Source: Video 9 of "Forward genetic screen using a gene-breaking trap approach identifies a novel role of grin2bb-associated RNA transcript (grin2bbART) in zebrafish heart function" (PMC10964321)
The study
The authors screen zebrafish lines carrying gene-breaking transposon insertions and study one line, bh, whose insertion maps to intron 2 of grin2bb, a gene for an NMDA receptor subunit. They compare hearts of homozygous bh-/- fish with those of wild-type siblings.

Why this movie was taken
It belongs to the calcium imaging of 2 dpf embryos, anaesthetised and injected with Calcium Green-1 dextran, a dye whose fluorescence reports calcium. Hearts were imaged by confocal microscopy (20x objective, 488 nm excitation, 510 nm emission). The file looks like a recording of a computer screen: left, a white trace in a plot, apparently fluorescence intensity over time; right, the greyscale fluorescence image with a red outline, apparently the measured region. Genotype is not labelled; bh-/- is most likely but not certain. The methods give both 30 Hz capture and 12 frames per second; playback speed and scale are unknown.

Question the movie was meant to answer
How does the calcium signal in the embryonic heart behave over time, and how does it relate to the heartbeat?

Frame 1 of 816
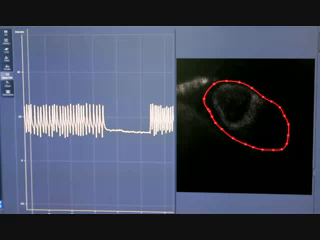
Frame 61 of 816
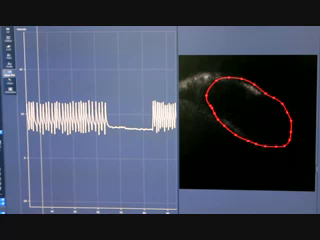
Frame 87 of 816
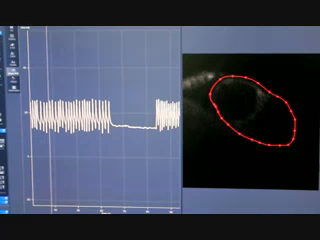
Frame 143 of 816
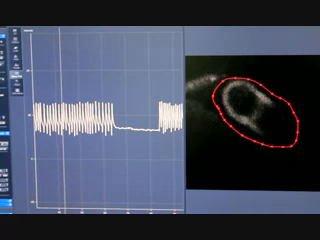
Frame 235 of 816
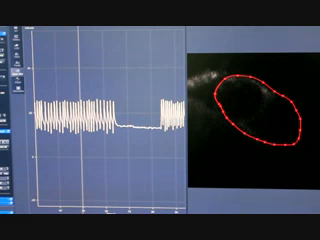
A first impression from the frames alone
The slow rate may be a time-base artefact: 30 Hz capture shown as 12 frames per second. The background gives both 30 Hz and 12 frames per second. If the axis was built at 12 per second from frames captured at 30 Hz, all times are stretched 2.5-fold. The first-train interval of about 1.2 would be about 0.48 s, near 125 beats per minute, close to the roughly 130 cited in the notes for this age, and the pause would last about 8 s, not 20 s. The coincidence is inference, but it could remove the apparent bradycardia while leaving the pause, which stays about 17 beats long on either scale.

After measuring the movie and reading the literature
Slow heartbeat probably not a clock error
The paper prints two conflicting frame rates and this file's true timestamps cannot be read, but the study's other recordings and counts point to a heart that really was slow, so a clock error is the less likely explanation.

The question is whether this embryo's heart was slow, or only looks slow because frames captured 30 times a second were laid on an axis counting 12 a second. The test that would settle it, reading the original timestamps, could not be run, and the sampling interval could not be recovered from the cursor. What follows is indirect.

The reader's numbers hold for this one recording. On the plotted axis 27 peaks are spaced 1.26 s on average (48 bpm) and the pause lasts 20.2 s. Video 8, very probably the same recording, gives 51 bpm before and 69 bpm after the pause, though it shows 28 beats against 27 peaks in the overlap. The Methods do print both rates.

The explanation fares poorly. In the one pair of chamber movies with genotype text, the normal 48 hpf heart takes 14.5 file frames per beat and the one marked '..mu..' about 29, irregularly. A second pair, genotype inferred, gives 15.5 against 45. These are one fish each and assume equal playback speed. Manual counts agree: 36-66 against 120-150 bpm, and 48-51 bpm sits inside the mutant range.

The published calcium figure gives a further test. Its wild-type trace has about six samples per beat: 120 bpm at twelve per second, 300 at thirty, against 137 bpm for unanaesthetised 48 hpf fish (PMC13262856). So twelve fits a real heart, if the index is raw frames (inferred). Rescaling this movie would also make its post-pause rhythm about 172 bpm and its pause 8 s, below the 10 s to one minute reported at 3 dpf.

Some measurements cut the other way. Rescaling makes the pre-pause rate 119 bpm, close to normal. The figure's mutant is a different recording, its pause spanning about 11 beats rather than 16, and its early beats at twelve per second would be 84 bpm, above the paper's mutant range. This movie's genotype is unlabelled and its tick labels blurred. Anaesthesia may add to the slowing.

The proposed artefact is therefore unlikely, about 8%, but not excluded; another scale error is about 12%. One labelling fault emerged: Fig 8G's axis says seconds but is most likely sample number, because in seconds the control would beat ten times a minute. The adult ECG also looks inconsistent by eye, 1.2 s in the wild-type trace against 0.6 s in the bar chart. Neither undermines the slow rate.

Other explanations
A) 12-per-second axis on 30 Hz frames (first reader): about 8%. For: the Methods conflict, and 119 bpm before the pause. Against: Fig 8G wild type would run at 300 bpm at 30 Hz; independent manual counts; post-pause about 172 bpm; pause below the reported range. Not excluded: no timestamps. 
B) Another scale error on this axis, for example 2x: about 12%. For: blurred labels, unresolved sampling interval. Against: agreement with manual mutant counts. 
C) True time, but slowing partly from anaesthetic, injection, laser or cooling: compatible with the best explanation, about 30% that it contributes; untested, since no unlabelled-genotype control was filmed with this axis. 
D) Playback speed mistaken for heart rate: does not apply to axis readings.

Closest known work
PMC10964321 (opened, source): slow mutant rate and pauses by independent counting; prints the conflicting rates; does not discuss a time-base error in the parts read. 
PMC13262856 (opened, passages; nearest outside paper read): wild type 137 +/- 8 bpm at 48 hpf; same stage, no mutant or calcium. Used to judge which frame rate is plausible. 
PMC4335124 (abstract only): schneckentempo, zebrafish embryos with genetic bradycardia; different gene. 
PMC7785991 (abstract only): MCU mutant with sinus arrest; different gene and stage. 
PMC7219707 (abstract only): sinus arrest in ageing adult zebrafish. 
No paper on this timing error was found (a check irrelevant). Left as new: only a probable axis-label correction for Fig 8G, not biology.

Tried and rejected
Acquisition interval from cursor steps: too fine at 320x240; the first tracker locked on the panel edge, the corrected one works to about 1 px. Distinct source frames in Video 8: every kept 4th frame differs, giving only a lower bound near 5 per axis-second. Fig 8G mutant as the same recording: rejected, pause-to-interval about 11 v 16. Video 7: labelled grin2bb ATG MO 3 dpf, no clean period. Videos 1 and 2 not opened.

